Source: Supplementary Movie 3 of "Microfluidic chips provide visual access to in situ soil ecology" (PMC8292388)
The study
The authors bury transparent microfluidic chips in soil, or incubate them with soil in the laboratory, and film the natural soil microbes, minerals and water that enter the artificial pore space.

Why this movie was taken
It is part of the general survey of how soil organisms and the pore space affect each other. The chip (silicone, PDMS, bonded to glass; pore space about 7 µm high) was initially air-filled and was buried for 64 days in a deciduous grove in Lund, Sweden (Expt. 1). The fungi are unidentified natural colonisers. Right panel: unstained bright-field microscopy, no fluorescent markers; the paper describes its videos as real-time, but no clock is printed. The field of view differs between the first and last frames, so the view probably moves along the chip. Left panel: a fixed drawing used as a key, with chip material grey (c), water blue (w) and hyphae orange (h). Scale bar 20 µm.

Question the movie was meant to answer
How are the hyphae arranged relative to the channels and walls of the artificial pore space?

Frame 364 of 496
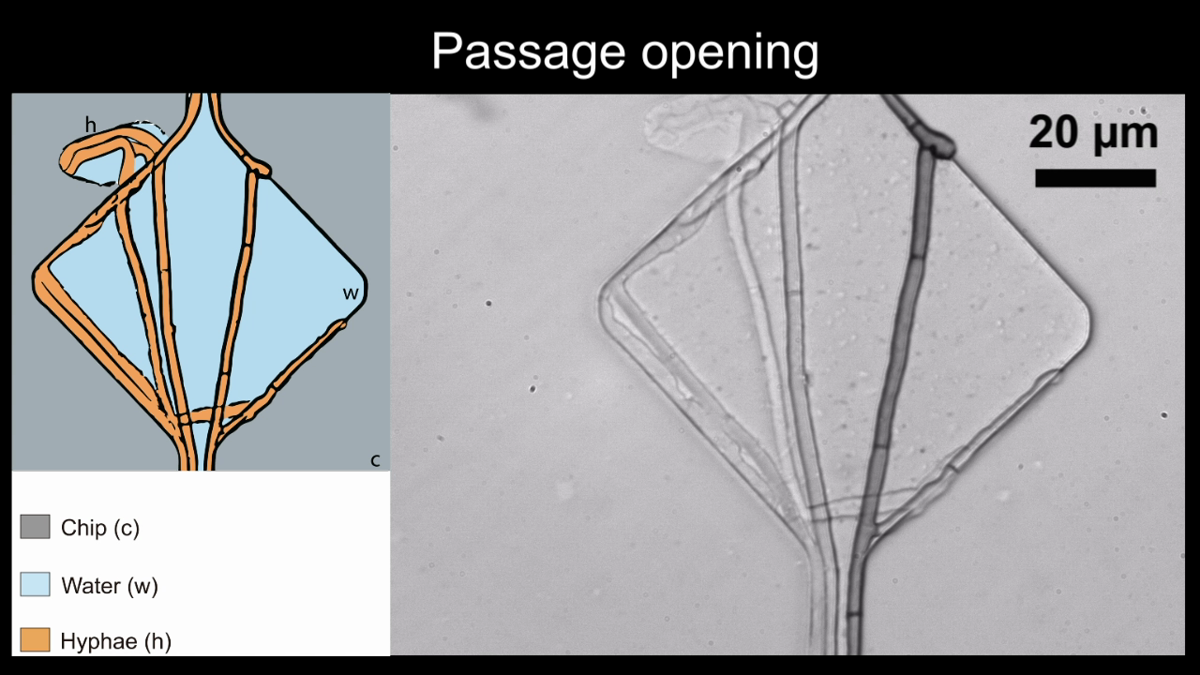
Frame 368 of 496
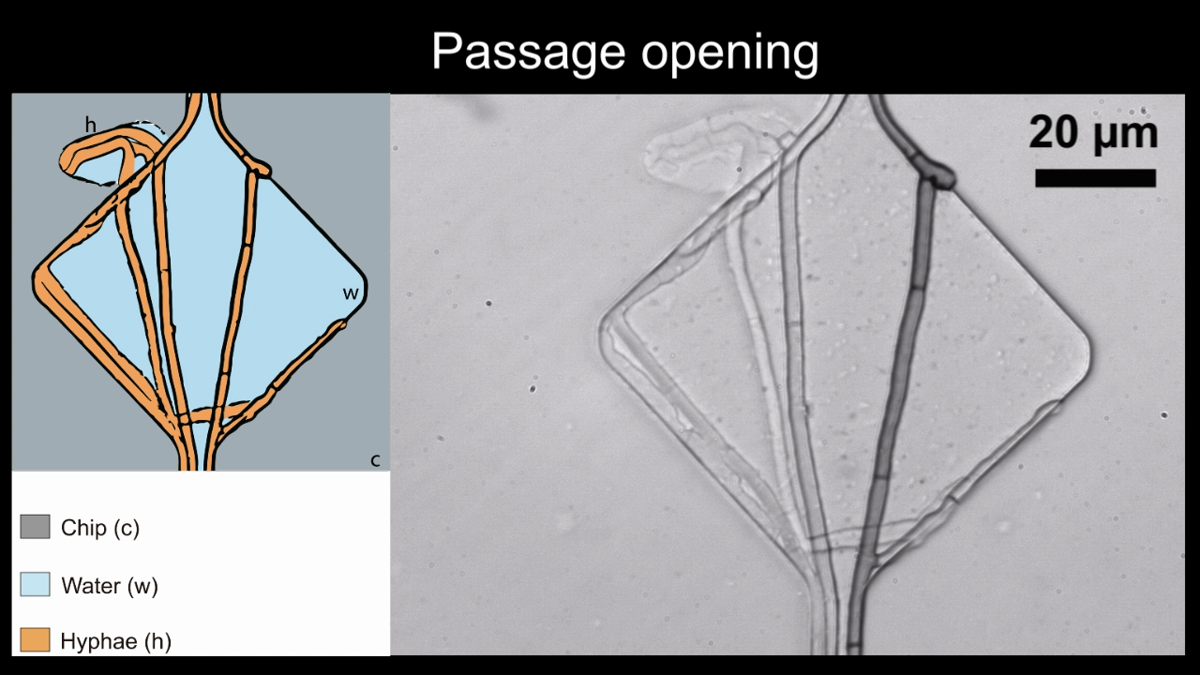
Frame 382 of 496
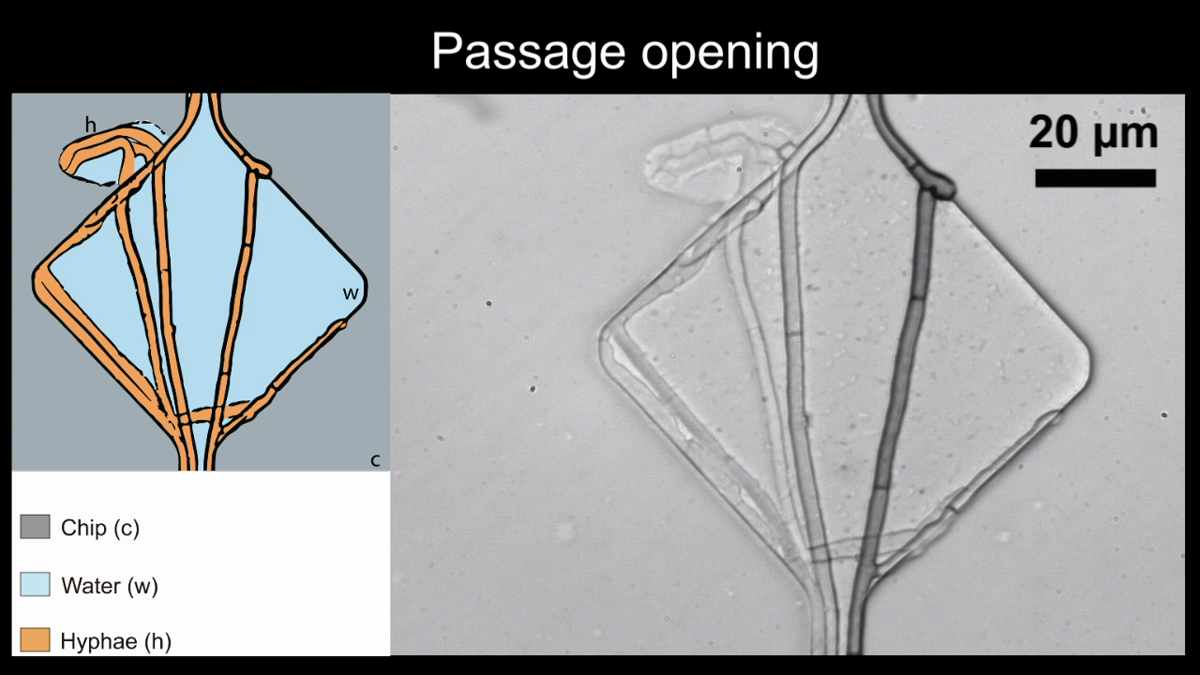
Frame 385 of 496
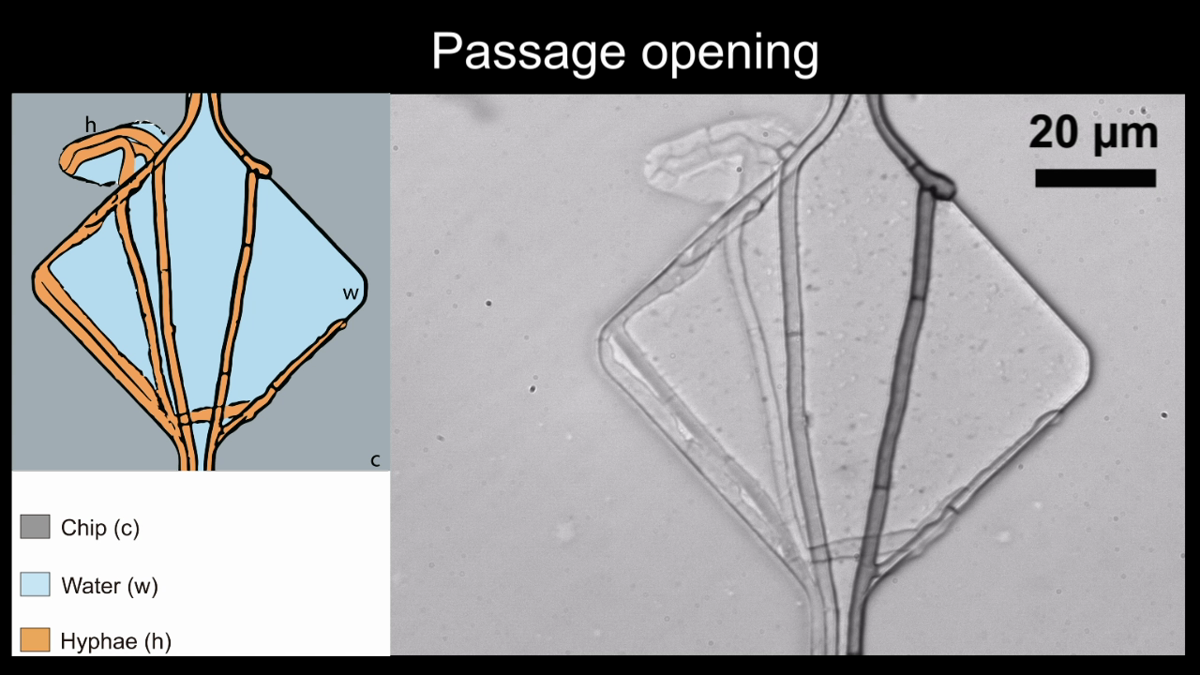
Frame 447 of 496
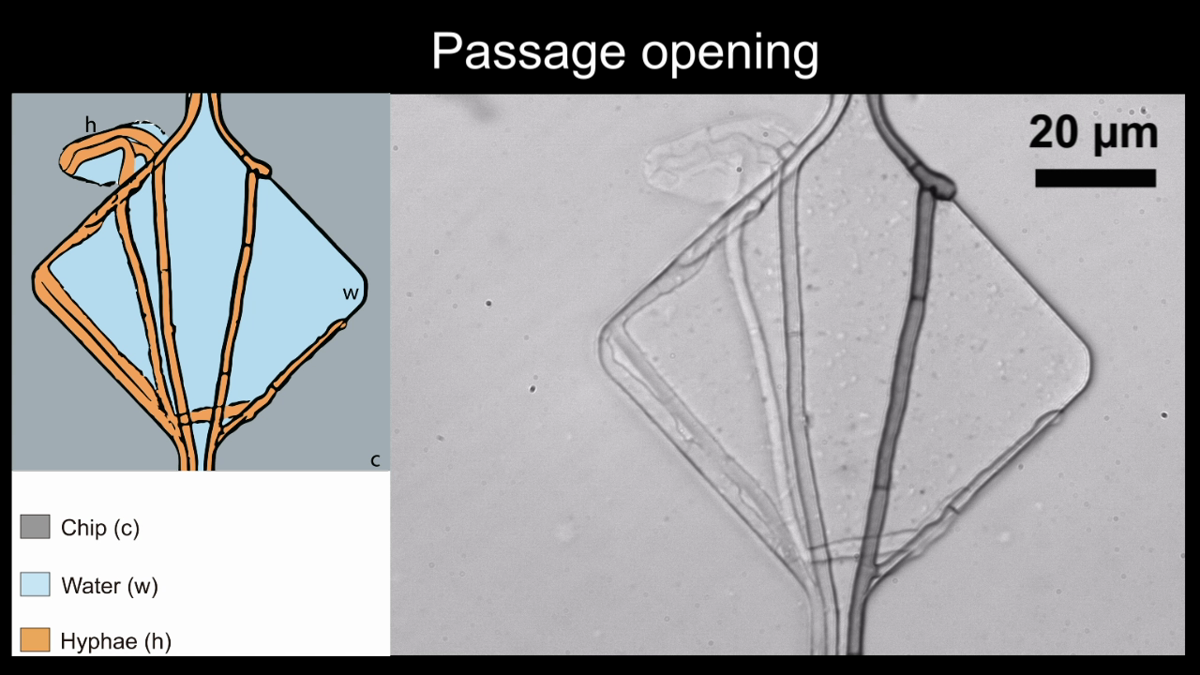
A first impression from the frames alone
A folded hypha sits in a blister-like envelope beyond the pore wall. Seen: a faint tube, bent sharply back on itself, lies outside the moulded outline inside a broader rounded envelope, and both move with the chip. The title and drawing already present this as a hypha and water outside the pore, so the event itself is expected. The closed, rounded shape of the envelope, only slightly larger than the fold, is less expected. Inference: if the envelope is lifted silicone, it is a small pressure-driven delamination whose size could be used to estimate hyphal force against silicone-glass adhesion. If it is a pre-existing bonding void, the hypha only found it.

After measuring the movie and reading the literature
Fungal thread squeezed under a chip wall
In one chamber, a soil fungus thread lies folded in a small pocket outside the moulded wall; the paper already shows this pocket and explains it as a thread squeezing between silicone and glass.

What could not be tested comes first: the movie does not show the hypha entering, there is no picture of the empty chip, and no height was measured. Cause and force are inference. The evidence is one pocket in one chamber.

The movie pans along a channel to a diamond chamber crossed by several hyphae. Just outside the upper left wall lies a pale, rounded pocket holding a folded hypha. The first reader's observation is right. In 31 of 31 frames tested the pocket stays fixed to the chamber within about one pixel while the view travels 294 pixels. Pictures are repeated three or four times in the file, so this is a survey of anatomy and not a record of growth.

The averaged picture changes the description. A pale hypha passes under the wall, and strips with septa lead back to the wall about 14 um away. The outermost strip is 2.7-3.0 um wide, like two hyphae in the chamber. So the upper 'envelope' is essentially the hypha's own outer wall, with at most a soft rim of about 2 um. Only the lower side has a clear lobe. The pocket opens to the chamber and is not closed. Its outline is three to six times fainter than the moulded wall; a thinner gap would explain this, but contrast does not measure height.

The best explanation is that the hypha parted the silicone from the glass and folded in the seam (about 70%). Against it, the lower lobe is wider than the hypha, and other hyphae along the walls made no such pocket. A weak bonding spot that the hypha found is the main rival (25%). None of five other movies showed a comparable pocket, using a contrast stretch that makes this one obvious. But only two come from the same field experiment, so this is weak evidence against common voids. The scale is also doubtful: the diamond measures 82 um here, 140 um by the supplement, and about 105-134 um in three laboratory movies. Any force estimate would be unsafe.

The paper already reports the event. Figure 1d is this chamber with an arrow on the fold, and the text says hyphae squeeze between PDMS and glass with the help of tip forces. The nearest other paper I opened, PMC8163874, describes hyphae breaking the chip bond and growing on in the seam; PMC11684722 reports bond breaking by Morchella and Fusarium. What is left is the fold of one hypha at one site. It illustrates a known behaviour well and scores low.

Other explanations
1. Pre-existing bonding void or weak spot found, and perhaps enlarged, by the hypha. About 25%. FOR: 1 site only; lower lobe wider than the hypha; chips were only gently pressed in the centre parts before heating. AGAINST: the upper outline fits the hypha; no comparable void in 11 sampled frames of five other movies. Deciding test, an image of the empty chip, is unavailable.
2. Growth through bulk PDMS above the glass. About 3%. FOR: Candida does this in PDMS of suitable stiffness. AGAINST: an open lobe and flat outline fit a seam better; depth was not measured.
3. Debris, a hypha outside the chip, or an imaging artefact. About 2%. AGAINST: continuous with the chamber hypha, septate, fixed to the chip in 31 of 31 frames.

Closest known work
PMC8292388 (source, opened): same site and mechanism; gives no dimensions in the passages read.
PMC8163874 (opened; similar Soil Chip with diamonds): L. gentianeus hyphae break the chip bond and grow between PDMS and glass (Fig. 6e); L. leucothites also grew beneath obstacles. Same mechanism; those hyphae continued in their original direction, while here the hypha is folded back.
PMC11684722 (opened): Morchella and Fusarium disrupt the PDMS-glass bond. Same mechanism; no folded pocket in the passages read.
PMC7488538 (opened): Candida filaments penetrate bulk PDMS and buckle. Different organism and route.
PMC8092280 and PMC5431147 (search abstracts only): tip growth through gaps of about 1 um.
Left as new: only the fold and dimensions of one pocket, on a doubtful scale.

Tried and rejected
Template tracking before about frame 460 gave poor matches because the site is clipped; discarded and repeated on frames 466-496. The first scale-bar measurements failed and were redone. The 'free wall control' profile in a check crossed the dark hypha and was discarded, so there is no clean wall control for the contrast. Scanning the pan for further breaches found none of this kind. The debris strip in Movie 14 at 41 d was considered as a hypha-free void and left ambiguous. Estimating force from pocket size was rejected: gap height, wall stiffness and adhesion are unknown and the scale is doubtful.

